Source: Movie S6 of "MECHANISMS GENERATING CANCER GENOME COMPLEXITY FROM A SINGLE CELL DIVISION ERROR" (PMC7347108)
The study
The authors induce chromosome bridges, DNA threads that link two daughter cells after division, follow them by live imaging, and sequence the genomes of single daughter cells to study what happens to bridge DNA.

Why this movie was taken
It illustrates an experiment in which a glass capillary is used to apply mechanical force to a bridge; in this experiment cells are collected immediately afterwards for sequencing. The first frames are a differential interference contrast image with labels: open white arrow, bridge between two daughter cells; filled white arrow, capillary; scale bar 60 µm. Later frames are a time-lapse of GFP-BAF, a chromosome bridge reporter, in inverted greyscale (dark is signal), with a clock in seconds. The fluorescence view appears mirrored left to right relative to the first image. Open cyan arrowheads are added by the authors. Widefield, 20x objective. The cell line is not stated for this movie; probably RPE-1. The bridge induction method is not stated.

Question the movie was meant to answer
What happens to the bridge and the two connected cells when the capillary is used on them, and over what time?

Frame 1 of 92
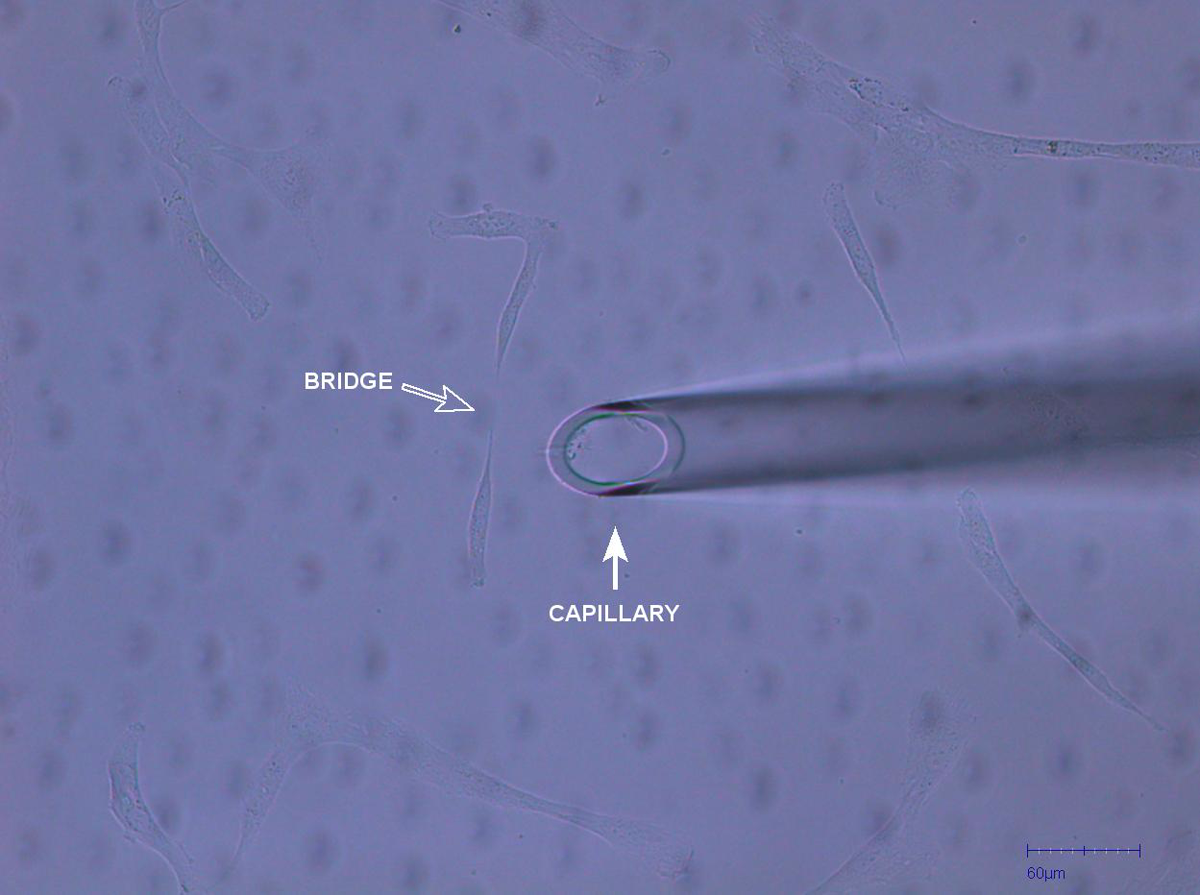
Two sister cells remain physically joined by chromatin that failed to separate at their last division. A chromosome bridge can form when, for example, a fused dicentric chromosome has its two centromeres pulled to opposite poles. From other work, such a bridge is a continuous nuclear extension wrapped in nuclear envelope and a thin sleeve of cytoplasm, and it can persist for hours into interphase while the daughters crawl apart. Adhesion and actomyosin contractility at each end then load the DNA. BAF, the reporter used later, binds double-stranded DNA and tethers it to nuclear envelope proteins, so it should trace the thread between the nuclei.

The experiment asks whether external mechanical force is enough to break the bridge, and what happens to the two cells, which are then collected for sequencing.

At this point the pair is intact and apparently untouched. Both sisters are attached, elongated and tapered toward each other, as expected of cells that have migrated apart, with a barely resolvable connection of roughly 35 µm between their tips. The capillary's open end sits about 30 µm to the side. Contrast here comes from the cell bodies, so DNA within the link cannot be confirmed yet. The upper sister's far end runs into a cell body lying crosswise, probably a neighbour; otherwise neighbours are sparse near the bridge, leaving it accessible.

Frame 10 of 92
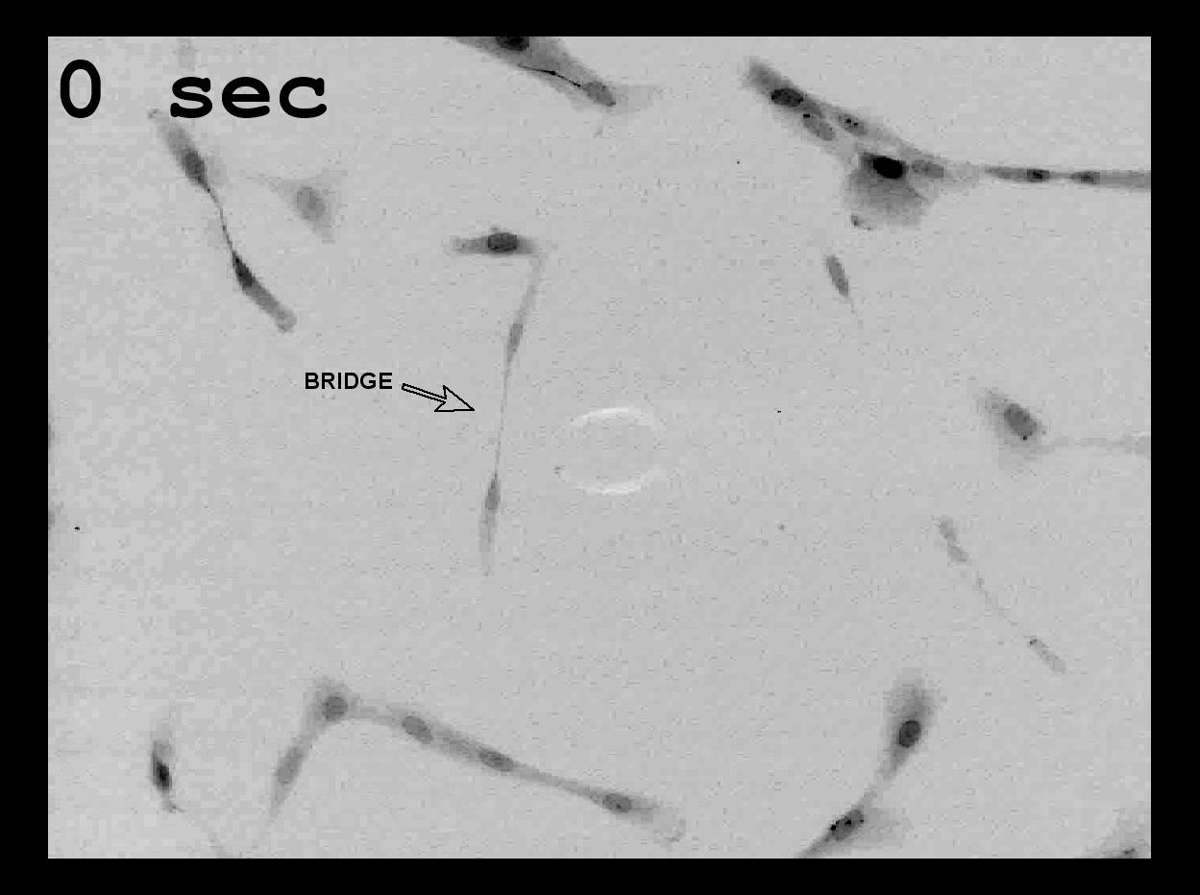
The two sisters are still joined, and GFP-BAF now gives molecular support for a chromatin bridge. A faint, unbroken thread runs about 85 µm between their nuclei, so it extends through the tapered cell bodies as well as the gap between them. BAF's DNA binding makes a continuous nuclear extension the likely reading. Diffuse GFP-BAF also fills the cytoplasm, however, so some of this weak signal could come from the cytoplasmic sleeve. The thread is nearly straight, which fits a bridge held taut between adherent cells, though tension is not measured here.

The clock reads 0 s and the capillary remains beside the bridge, so this is the state before any visible manipulation. Other pairs also have threads between their nuclei, suggesting that bridge formation was common in this culture. The crosswise cell against the upper sister has its own, brighter nucleus, so it is a separate neighbour and not part of the sister.

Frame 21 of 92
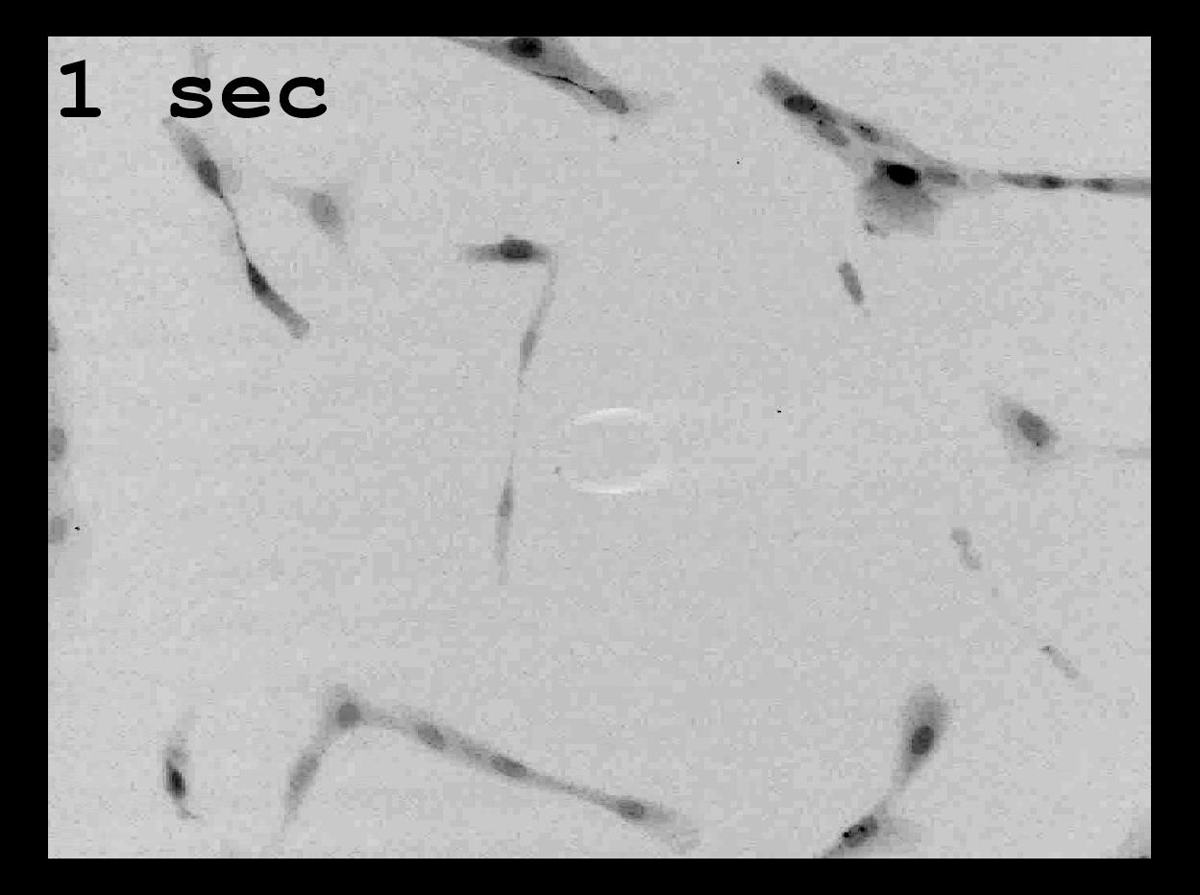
The sisters have not visibly responded yet. The dish is being moved under a stationary capillary, bringing the bridge toward its mouth. Every cell in the field shifts together by roughly 8 µm while the capillary rim stays put, so this displacement is stage movement rather than cell migration, which would take minutes to cover that distance, or a pull on this pair. The gap between bridge and capillary narrows but does not close.

Both sisters keep their spacing and tapered shape, and the thread between them stays nearly straight, with no bowing toward the capillary. That argues against substantial force acting on the bridge so far. Its GFP-BAF signal is weaker and harder to follow in places, but a thread in another bridged pair far from the capillary fades as well. Focus or image compression is therefore a likelier cause than DNA breakage or BAF loss. At 1 s, the connection is best considered still intact.

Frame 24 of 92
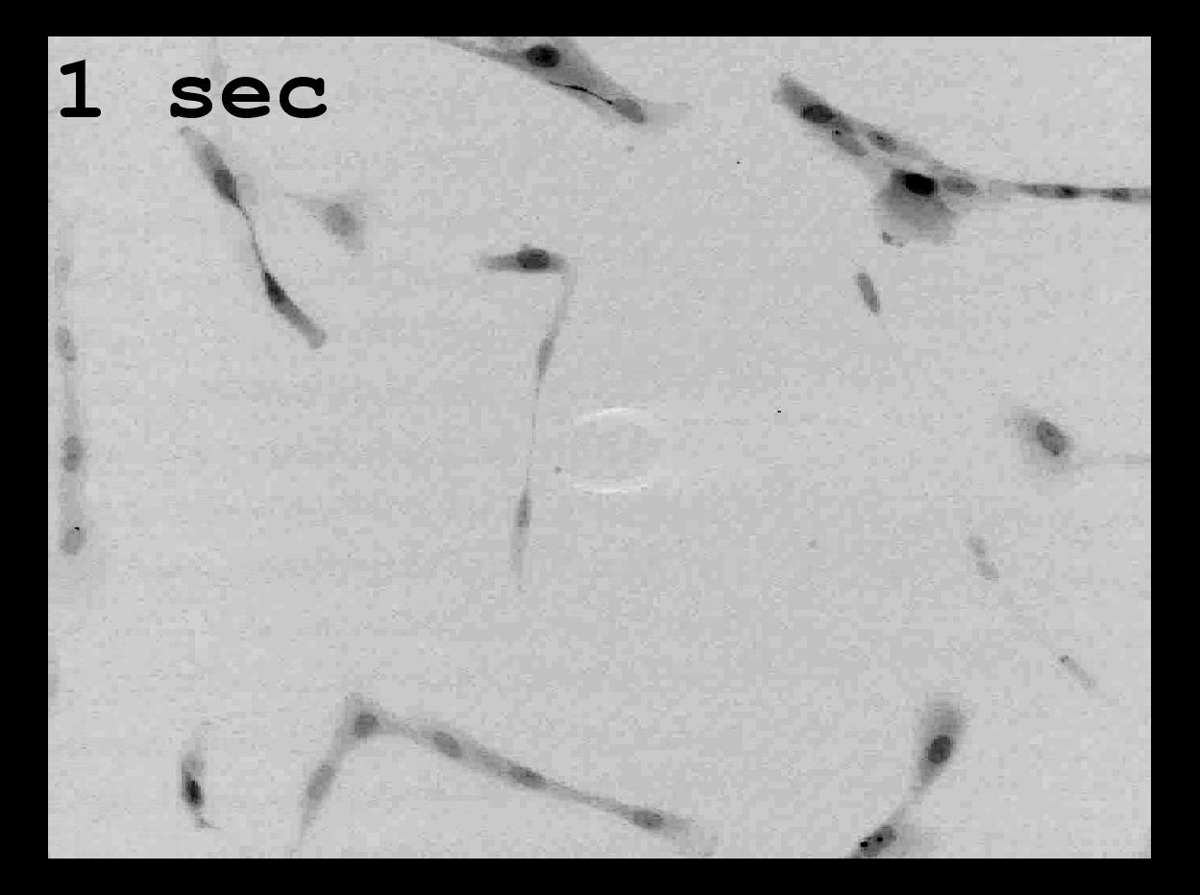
The bridge is still intact and the sisters remain mechanically undisturbed, while the stage carries them closer to the capillary. The whole population moves together by a further 10 µm or so as the rim stays fixed, bringing the thread to within roughly 10 µm of the capillary's outer wall in projection. No contact is visible, and height above the dish cannot be judged here.

GFP-BAF again traces a continuous thread from one nucleus to the other. Its return within a fraction of a second supports the earlier view that the weak stretches came from focus or compression. A snapped bridge would not be expected to rejoin, and BAF loss and reloading along the whole thread is an unlikely explanation.

The distance between the nuclei has not clearly changed, and the thread stays nearly straight. Both ends therefore seem to be held by their adherent cells, with no sign yet of suction or a sideways push deflecting the bridge.

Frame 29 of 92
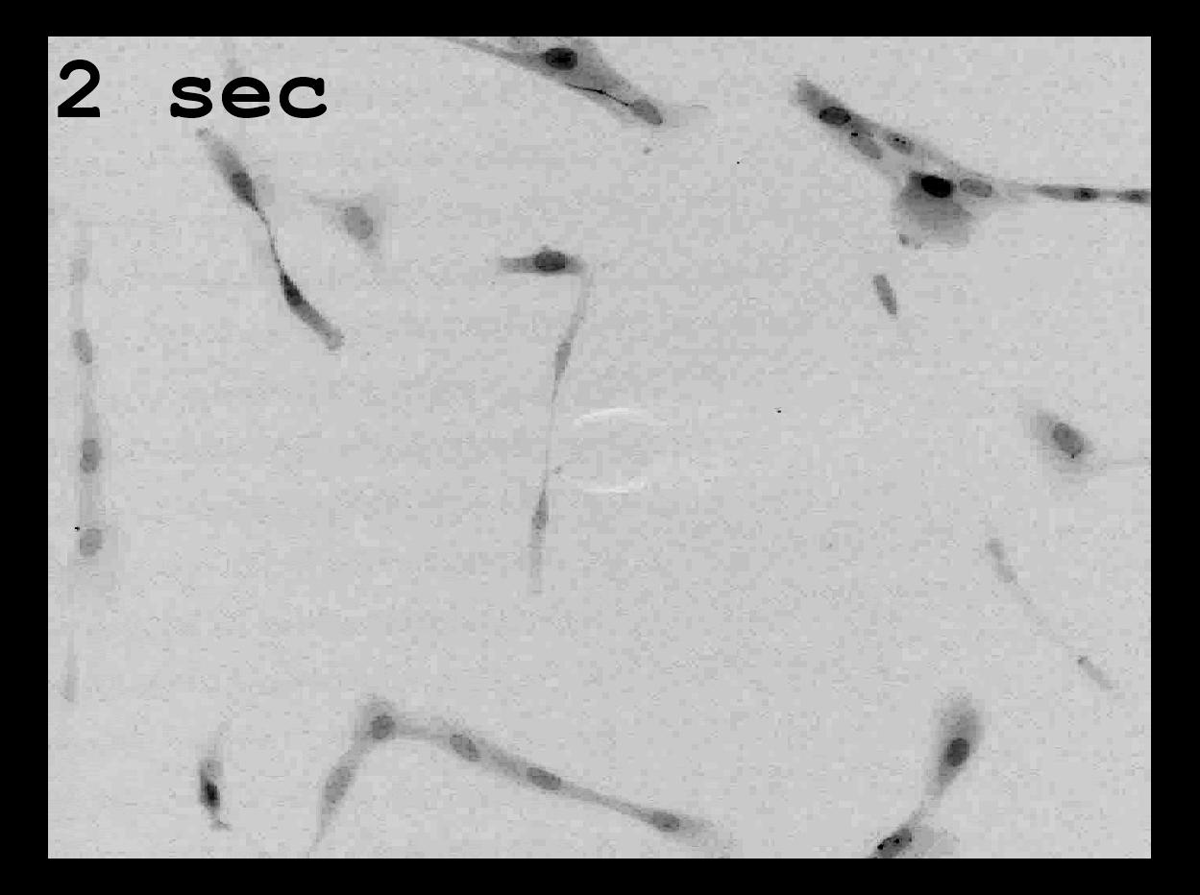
The bridge remains intact and has not visibly responded, although the stage has now carried it up to the capillary. All cells move together by about 9 µm while the rim stays put, leaving the thread within a few micrometres of the outer glass wall in projection. GFP-BAF still traces a faint connection between the two nuclei. Their separation stays near 84 µm, and neither tapered sister rounds up, recoils or shifts relative to its neighbours.

The thread does not bow toward the mouth even at this distance, so any suction or fluid drag is probably absent or too weak to bend a bridge held taut by its adherent cells. A height difference between bridge and mouth could also explain the lack of deflection. The small dark speck now beside the thread stays with the capillary rather than travelling with the cells, so it is probably not a bead or broken end of bridge chromatin.

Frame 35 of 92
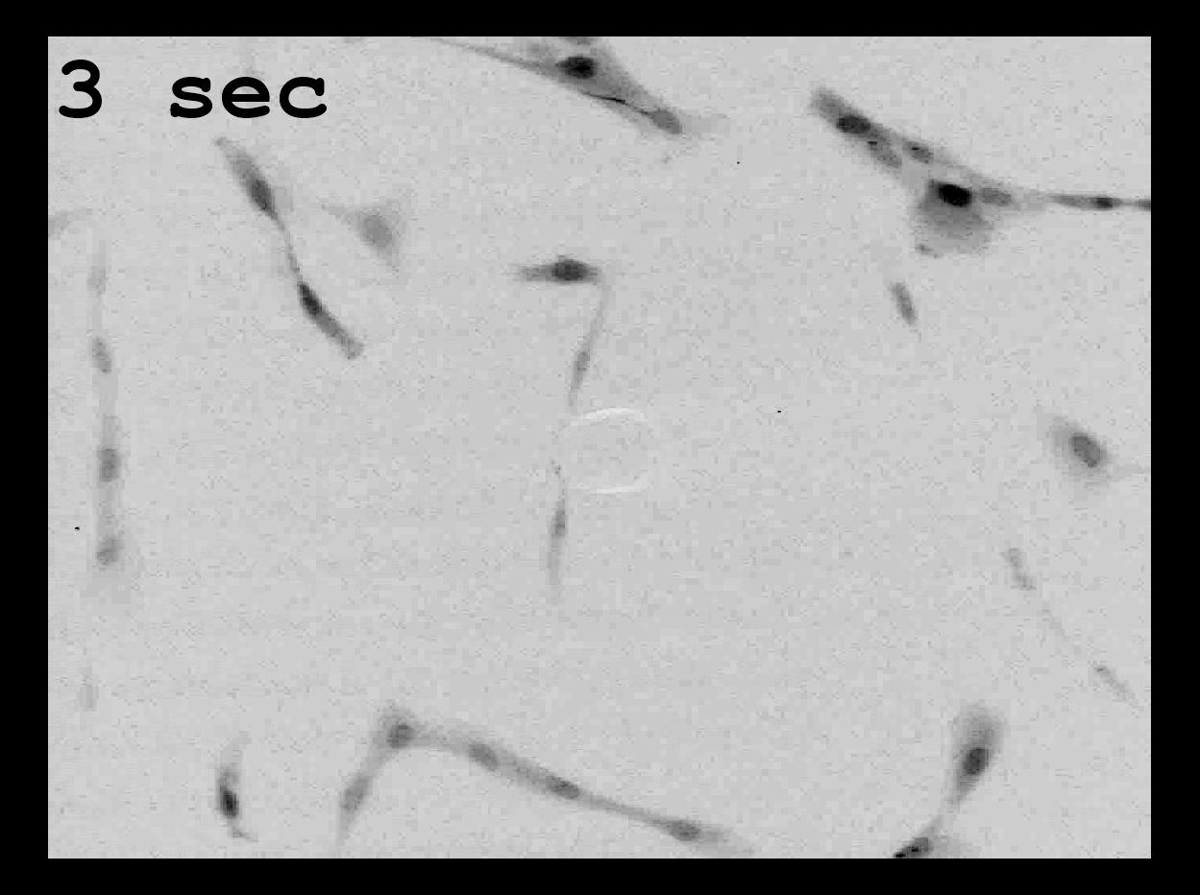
The bridge has probably met the capillary and is starting to take a sideways load. The stage carries all the cells another 11 µm or so toward the fixed rim, but since about 2.7 s the middle of the thread no longer keeps up. It now lies along the outside of the rim, about 8 µm off the straight line between the two nuclei, bowed away from the mouth. That direction fits the glass wall pushing the thread rather than suction drawing it in.

Both sister nuclei travel with their neighbours and stay about 84 µm apart, so the adhesions at each end are probably holding against this push. A bend this shallow would lengthen the thread by only about 2–3%, a small strain for chromatin, and slack could absorb it.

GFP-BAF is hard to follow where the thread meets the rim, so continuity there is uncertain. Other cells and bridges have also blurred, and neither side has visibly recoiled, so breakage is not established.

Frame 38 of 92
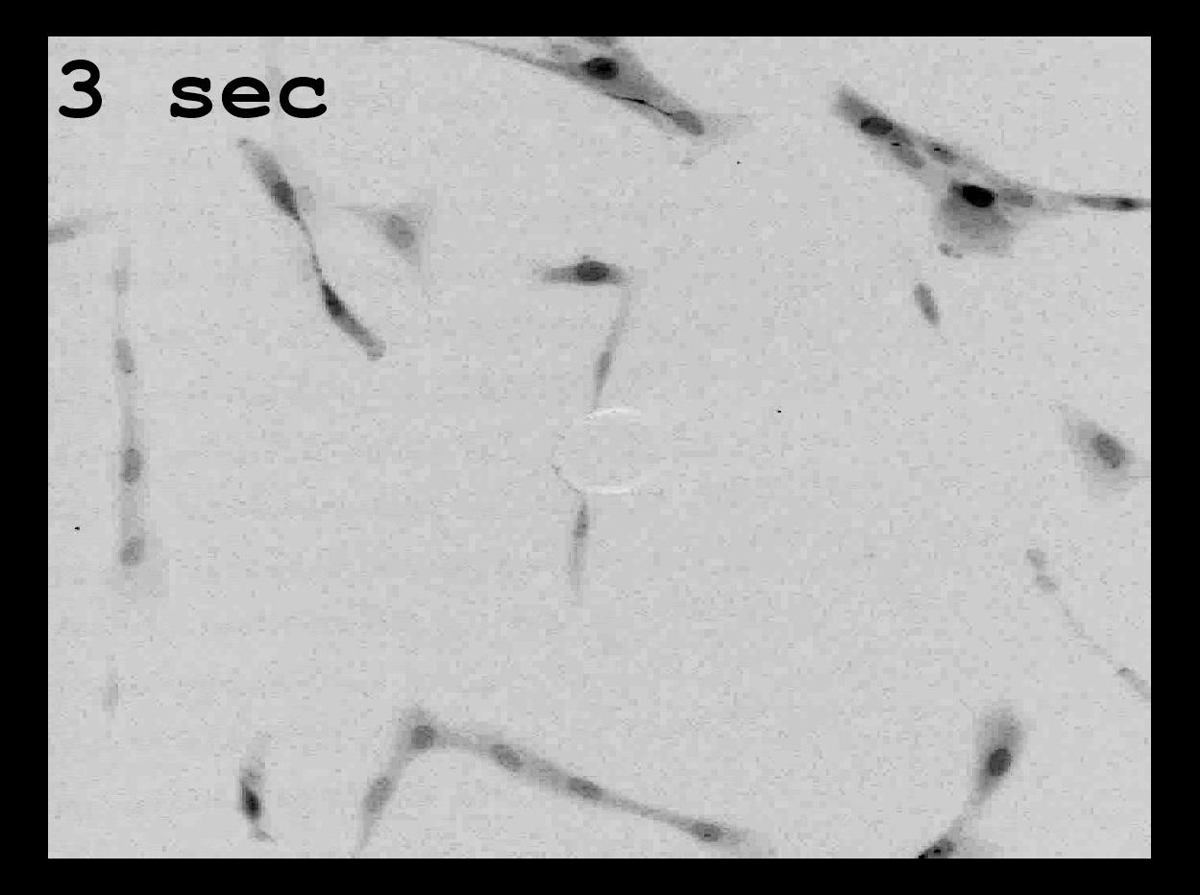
The capillary is bending the bridge strongly now, while both sisters still hold on. The cells have moved another 11 µm or so, carrying the straight line between the nuclei across the mouth, yet no thread crosses it. Instead, a thin GFP-BAF trace leaves the lower sister's tip and curves along the outside of the rim, and a fainter trace follows the rim down from the upper sister's tip, as if the glass were holding back the middle of one continuous bridge.

Following the rim all the way round, its path between the nuclei is about 12–17% longer than the straight line, far more than the few per cent of the first contact. Chromatin can stretch this much, with help from any slack or DNA drawn from the nuclei.

The nuclei remain about 84 µm apart and move with their neighbours, so adhesion is probably resisting the pull. Both halves of the detour can be followed faintly, and neither side recoils, so the bridge is probably intact.

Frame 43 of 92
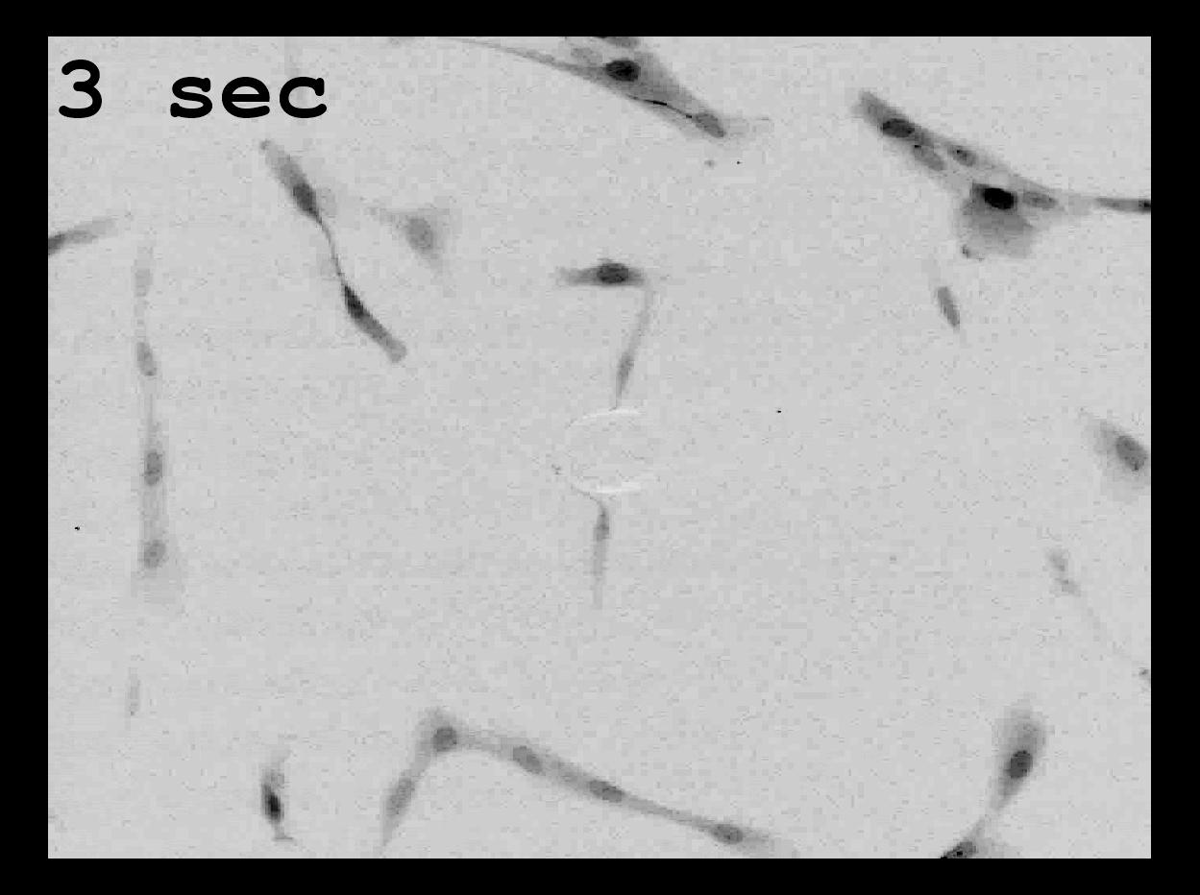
The bridge is being stretched further around the capillary while both sisters stay anchored. The stage carries every cell another 11 µm or so, and the two nuclei move with their neighbours, still about 83–84 µm apart. The lower sister's tip now trails back: a thin GFP-BAF trace curves from it onto the outer side of the rim, as expected of a tether held by the glass. A second trace leaves the upper sister's tip and curves along the opposite side of the rim, so the two arms make the shape of one thread looped round the glass. A freed end would be expected to recoil or straighten, and none visibly does.

If the thread is continuous round the far side, its path between the nuclei is now roughly 30–40% longer than the straight line. Chromatin probably accommodates this by unfolding and by paying out from the nuclei, with cytoplasm drawn along. Neither nucleus shifts by more than about 1 µm relative to its neighbours or visibly deforms, so the adhesions seem to bear the load.

